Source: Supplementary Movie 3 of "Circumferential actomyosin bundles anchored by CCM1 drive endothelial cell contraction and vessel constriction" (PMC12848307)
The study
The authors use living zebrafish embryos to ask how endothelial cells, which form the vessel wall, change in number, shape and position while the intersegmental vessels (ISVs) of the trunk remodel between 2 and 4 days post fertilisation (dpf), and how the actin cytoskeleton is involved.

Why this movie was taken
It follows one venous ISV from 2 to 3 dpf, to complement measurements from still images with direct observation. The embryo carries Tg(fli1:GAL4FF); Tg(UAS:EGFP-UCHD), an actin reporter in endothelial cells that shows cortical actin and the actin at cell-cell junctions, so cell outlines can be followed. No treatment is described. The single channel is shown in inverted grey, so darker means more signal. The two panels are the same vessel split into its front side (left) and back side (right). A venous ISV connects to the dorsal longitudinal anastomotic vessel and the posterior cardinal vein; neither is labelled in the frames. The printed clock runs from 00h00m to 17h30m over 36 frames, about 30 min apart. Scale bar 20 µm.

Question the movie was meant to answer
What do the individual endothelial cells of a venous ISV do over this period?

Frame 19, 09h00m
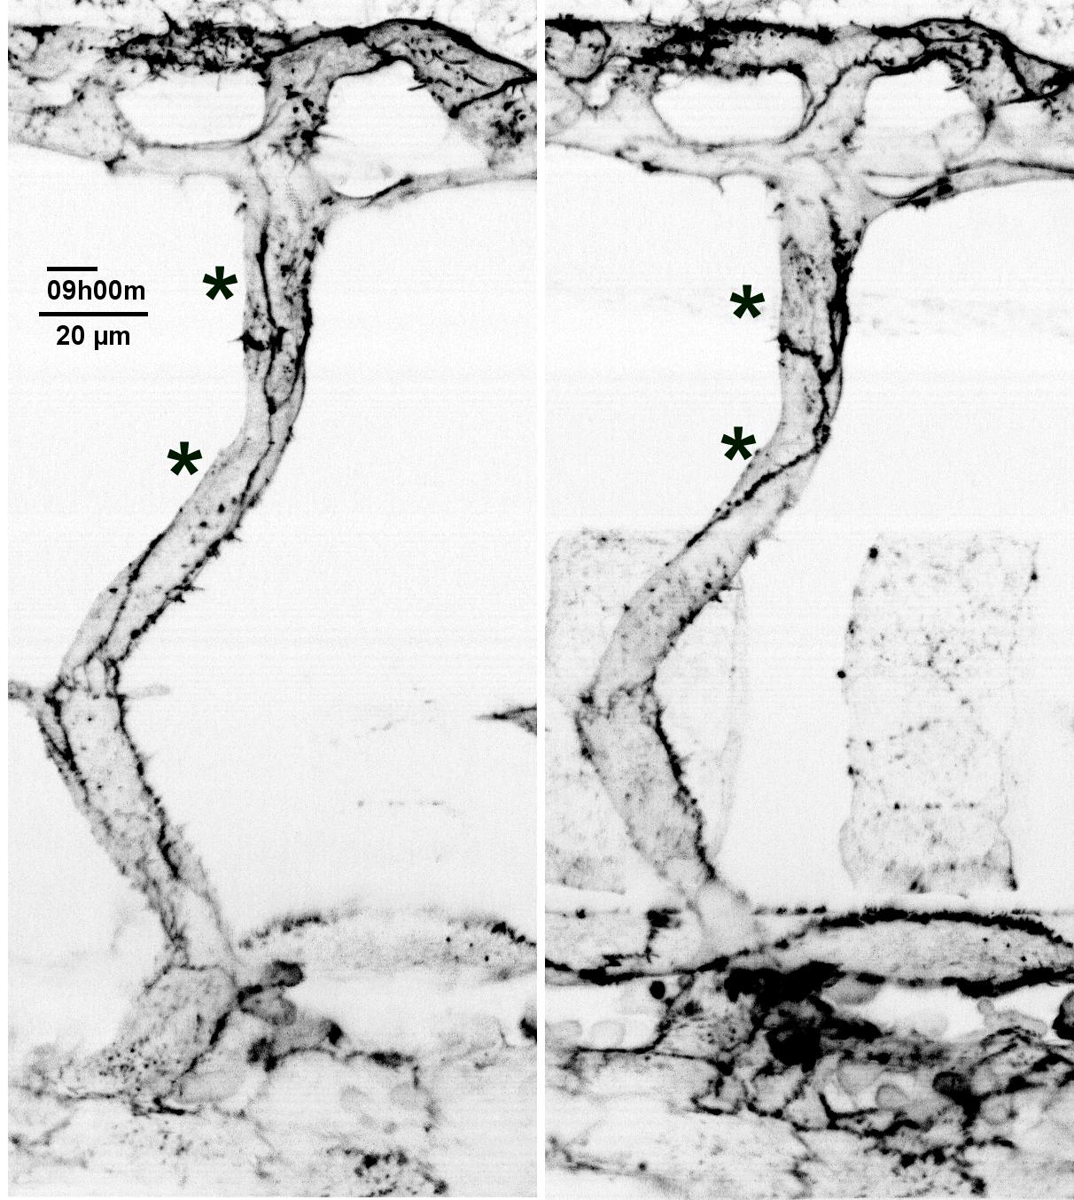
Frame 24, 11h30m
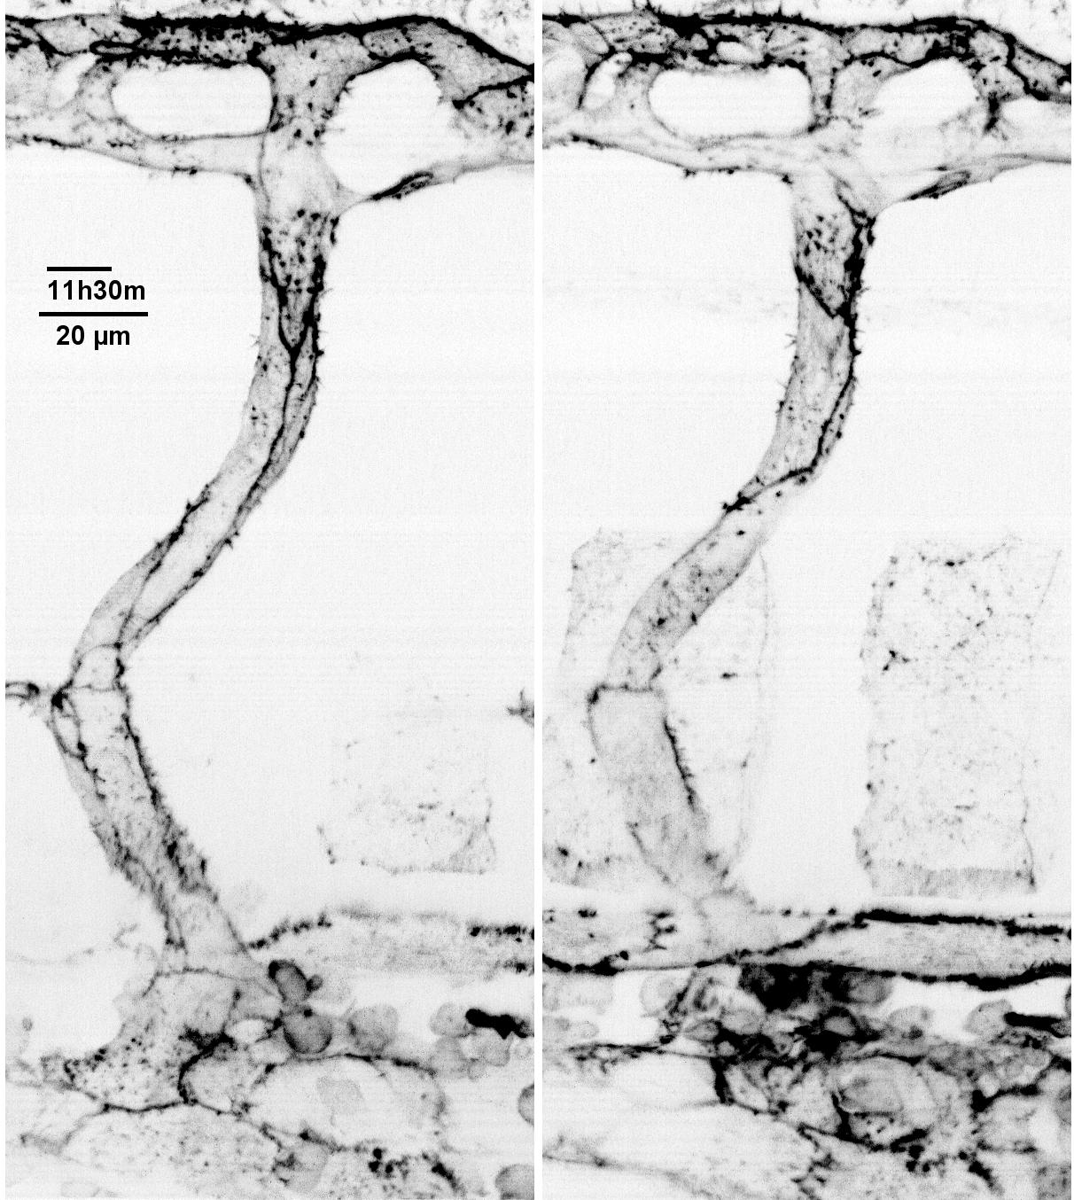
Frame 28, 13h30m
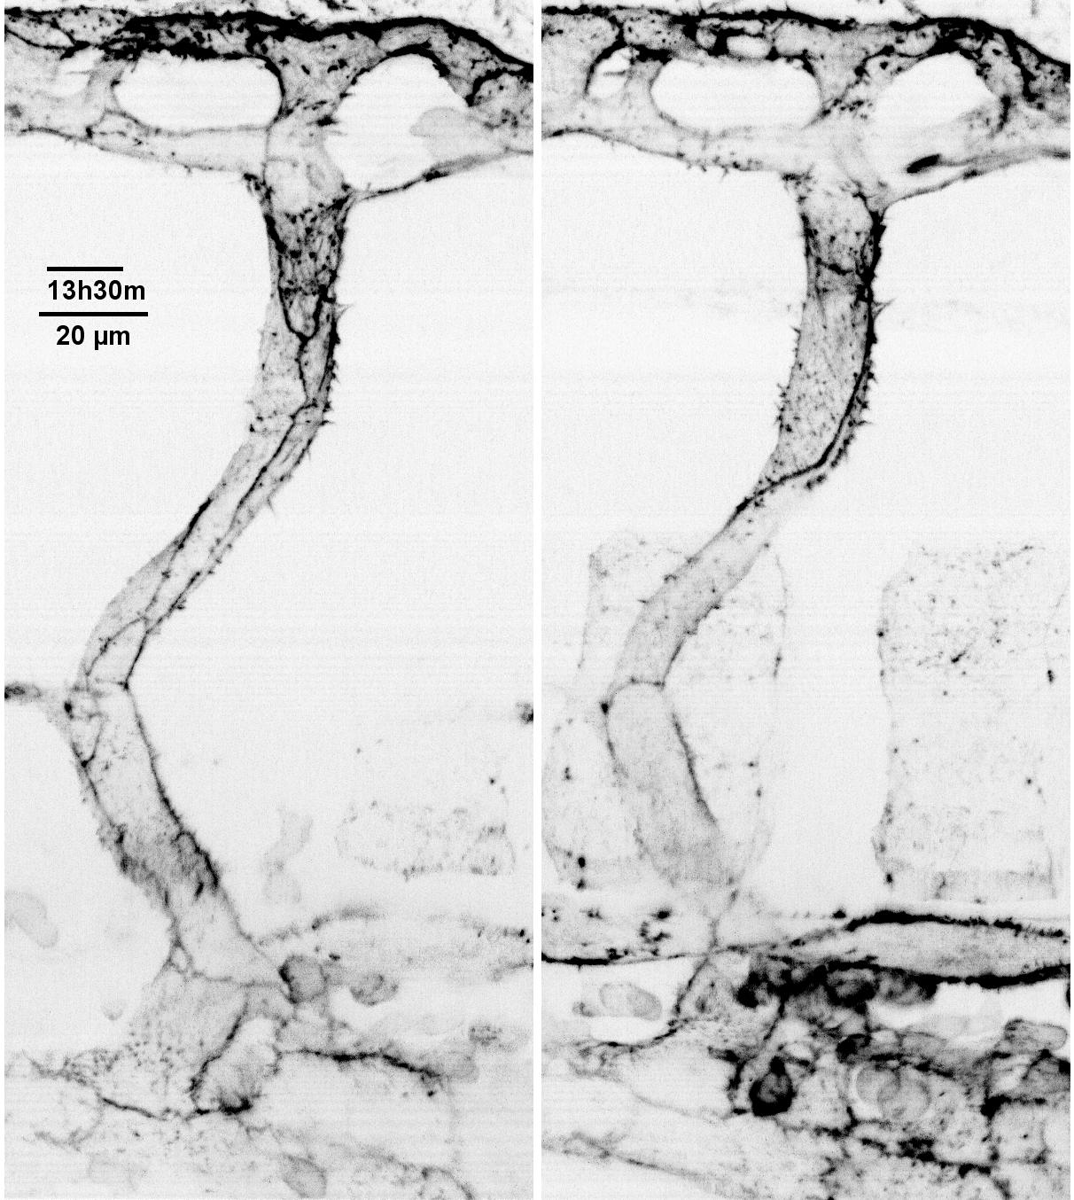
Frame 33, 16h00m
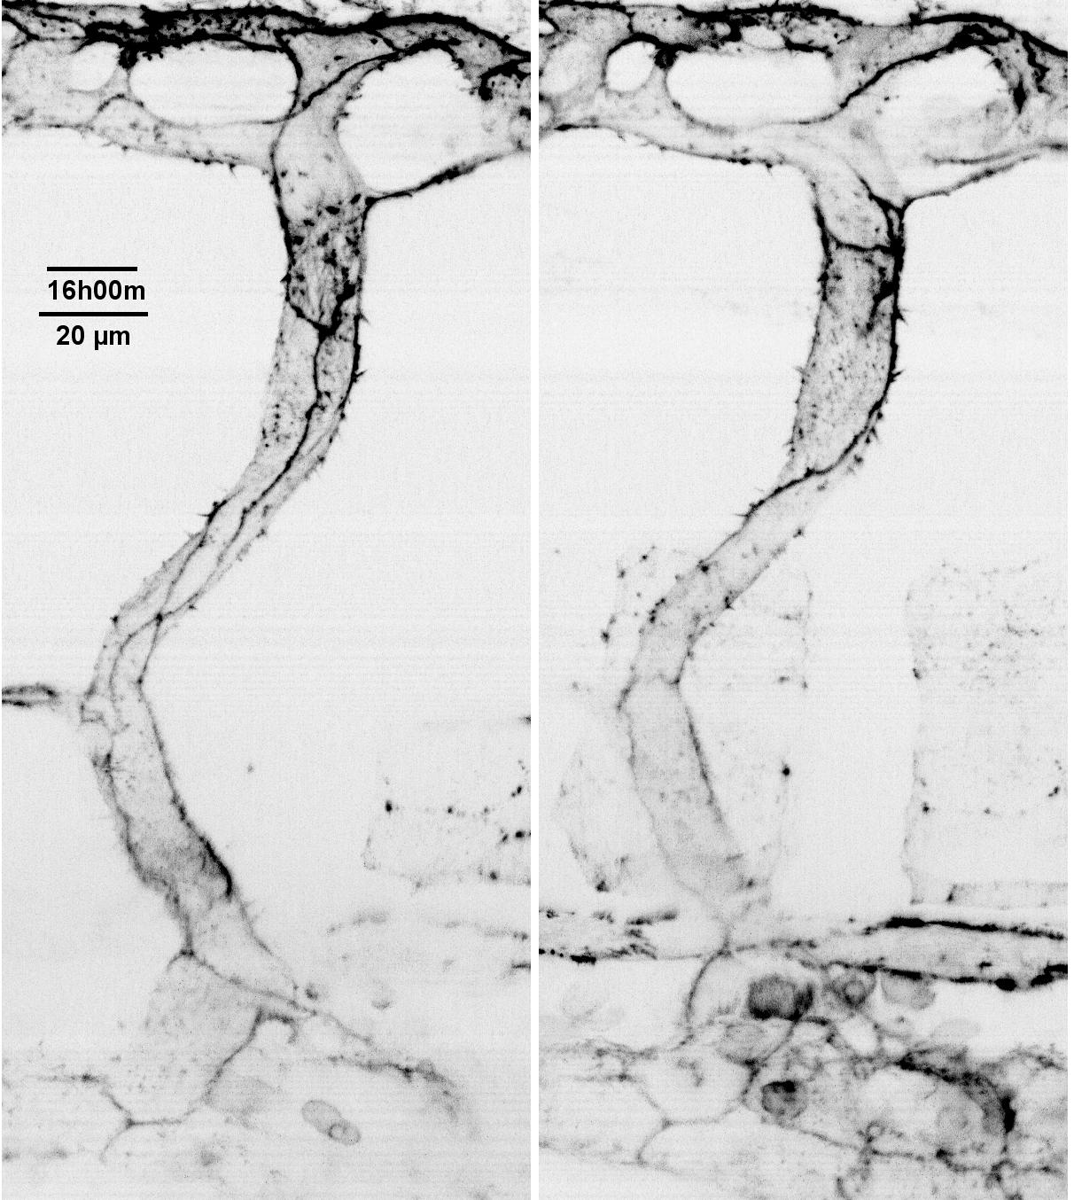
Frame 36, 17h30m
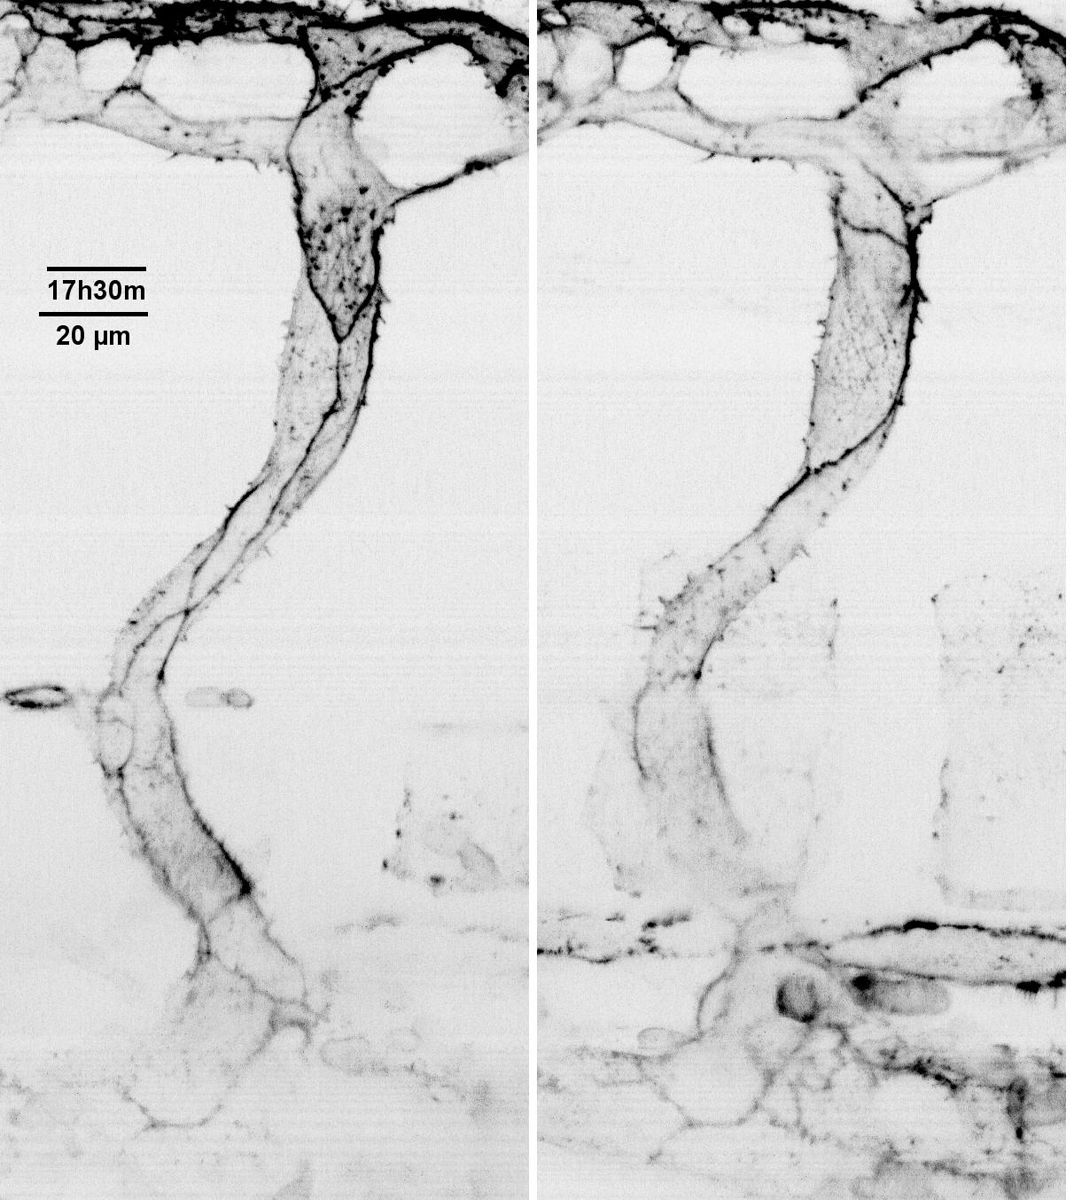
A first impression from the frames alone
Cells on opposite walls of the same tube move at different rates, so neighbours slide past each other. From 11h30m to the end, the daughters' back-wall border rises about 14 µm in total (from the notes). Over the same period the facing neighbour's wedge tip shows almost no net movement. Rigid rotation, growth or whole-vessel drift would not separate the two this way. Inference: cells shear past each other along lengthwise junctions that stay sealed, and the wedge cell may be anchored while the daughter pair is motile. Work on venous ISVs describes dorsal, upstream migration; wall-to-wall differences within one vessel are not mentioned in the background.

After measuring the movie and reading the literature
Vessel-wall cells change neighbours unevenly around the tube
In one small vein of a living zebrafish, the border between two new sister cells moved about 13 µm up the vessel over six hours while a neighbour's tip stayed put, but earlier the tip had moved too and the border also climbed the neighbour's own side, so this looks like ordinary cell rearrangement and not one wall sliding past an anchored other.

Limits first: this is one border and one tip in one vessel, followed semi-manually. Whether cell surfaces really slip could not be tested, and the one other venous movie did not repeat the pattern.

Between 2 and 3 dpf the wall cells of a venous intersegmental vessel are still changing places. The first reader saw that, late in this movie, the border between two daughter cells on the back wall climbs while a neighbouring wedge-shaped cell on the front keeps its tip still.

The measurement holds. From frame 24 to 36 the border moved 12.7 µm dorsally (2.18 ± 0.17 µm/h) and the tip 1.2 µm (0.19 ± 0.25 µm/h); their gap widened from 7.7 to 19.4 µm. The dorsal anastomotic vessel shifted only 0.5-0.6 µm, alike in both panels.

The reading of one wall sliding past an anchored other is weaker. In the four hours before, tip and border rose together, 13.1 and 17.0 µm, so the wedge is not anchored. The border is not confined to the back: on the front wall, beside the wedge, it rose 18.7 µm in frames 19-27, against 14.5 µm on the back. The contrast is therefore between cell borders, not walls, at least until frame 27, where the front trace ends. The rear of daughter #2, on the back wall, moved 3.4 µm: slow, though not zero. So #2 lengthens while #1 withdraws (inference). Earlier still, the wedge cell's own back border rose 11.4 µm, perhaps 8 after drift, while its front tip moved 1.1 µm: one cell can move its edges unequally around the tube without sliding.

Movie 4 gave a mixed answer. One end of a daughter border rose 9.8 µm, almost all before frame 13, and the neighbour's tail drifted ventrally. The movement is uneven, but not the same.

The source paper draws much of this. Fig. 3c colours these very cells, with #1 leaving to the dorsal vessel and 'Cells rearrange axially'; 82% of such vessels show division plus exchange. It gives no rate per border, and its last panel falls near frame 27. Endothelial cells moving along each other with intact junctions (PMC6119192) and upstream migration in venous vessels (PMC6294260) are both published.

Verdict: a real difference in one vessel, best explained (about 80%) by known rearrangement after division. What is left as new is a possible switch from joint to separate dorsal movement between neighbours, seen once, cause untested. Unwrapped stacks with a junction marker and mosaic labels, over several divisions, would decide it.

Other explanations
1. True shear between motile back-wall cells and an anchored front-wall cell (about 10%). For: the gap widens by about 12 µm with little drift. Against: the tip rose 13.1 µm just before; in frames 19-27 the same border rose on the front wall at least as fast as on the back; the rear of #2 moves slowly. Material slip could not be tested: cortical texture does not persist over 30 min (next-frame correlation 0.30 and 0.35 against 0.21 and 0.35 for distant frames).
2. Rotation or shift of the front/back split plane (about 7%). For: split plane chosen by hand, panels share signal, no z-stack. Against: rotation does not move a transverse line axially; an oblique junction could add a few µm.
3. Drift or vessel growth (about 3%). For: the paper reports vISVs lengthening from 2 to 3 dpf (Fig. 1d). Against: DLAV shift 0.5-0.6 µm, and the two features lie in the same stretch.
4. Tracking noise (under 1%). Against: slopes differ by 2.0 µm/h with errors of 0.17 and 0.25.

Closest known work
Nearest: PMC12848307 (source, opened): same vessel and cells, rearrangement and dorsal exit stated and drawn. Left over: the rates, and frames after about 27.
PMC6119192 (opened at passages): zebrafish endothelial cells 'move along each other while maintaining junctional integrity' by junction-based lamellipodia; junction movement also seen in perfused vessels. Same kind; differs in vessel (mainly DLAV anastomosis) and stage (about 32 hpf in the figure passages).
PMC6294260 (opened at passages): venous ISV cells migrate upstream against flow. Same vessel type and direction; no opposite-wall comparison in the passages read.
PMC4610218 (opened at passages): division in multicellular segmental vessels keeps the lumen and alters existing junctions. Differs: earlier stage, no later separation seen in the passages.
PMC6594931 (opened at passages): cells overtake each other in cultured aortic sprouts. Differs: in vitro sprouting.
PMC6240100 (opened at passages): rearrangement needed for multicellular tubes, PI3K-dependent. Differs: perturbation study.

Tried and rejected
Straightening by connected-region mask failed, replaced by row tracking. Drift as main cause rejected. Cortical speckle tracking to test real slip failed. 'Anchored wedge' rejected by frames 16-24. 'Difference between walls' not upheld: the border rises on the front wall too, frames 19-27. 'Motile daughter pair' weakened, not excluded, by the slow #2 rear. Movie 4 first looked by eye like a repeat; measured, most of its rise came before frame 13, so the repeat was withdrawn. The idea that wedge and upper daughter are one cell was dropped after Fig. 3c.

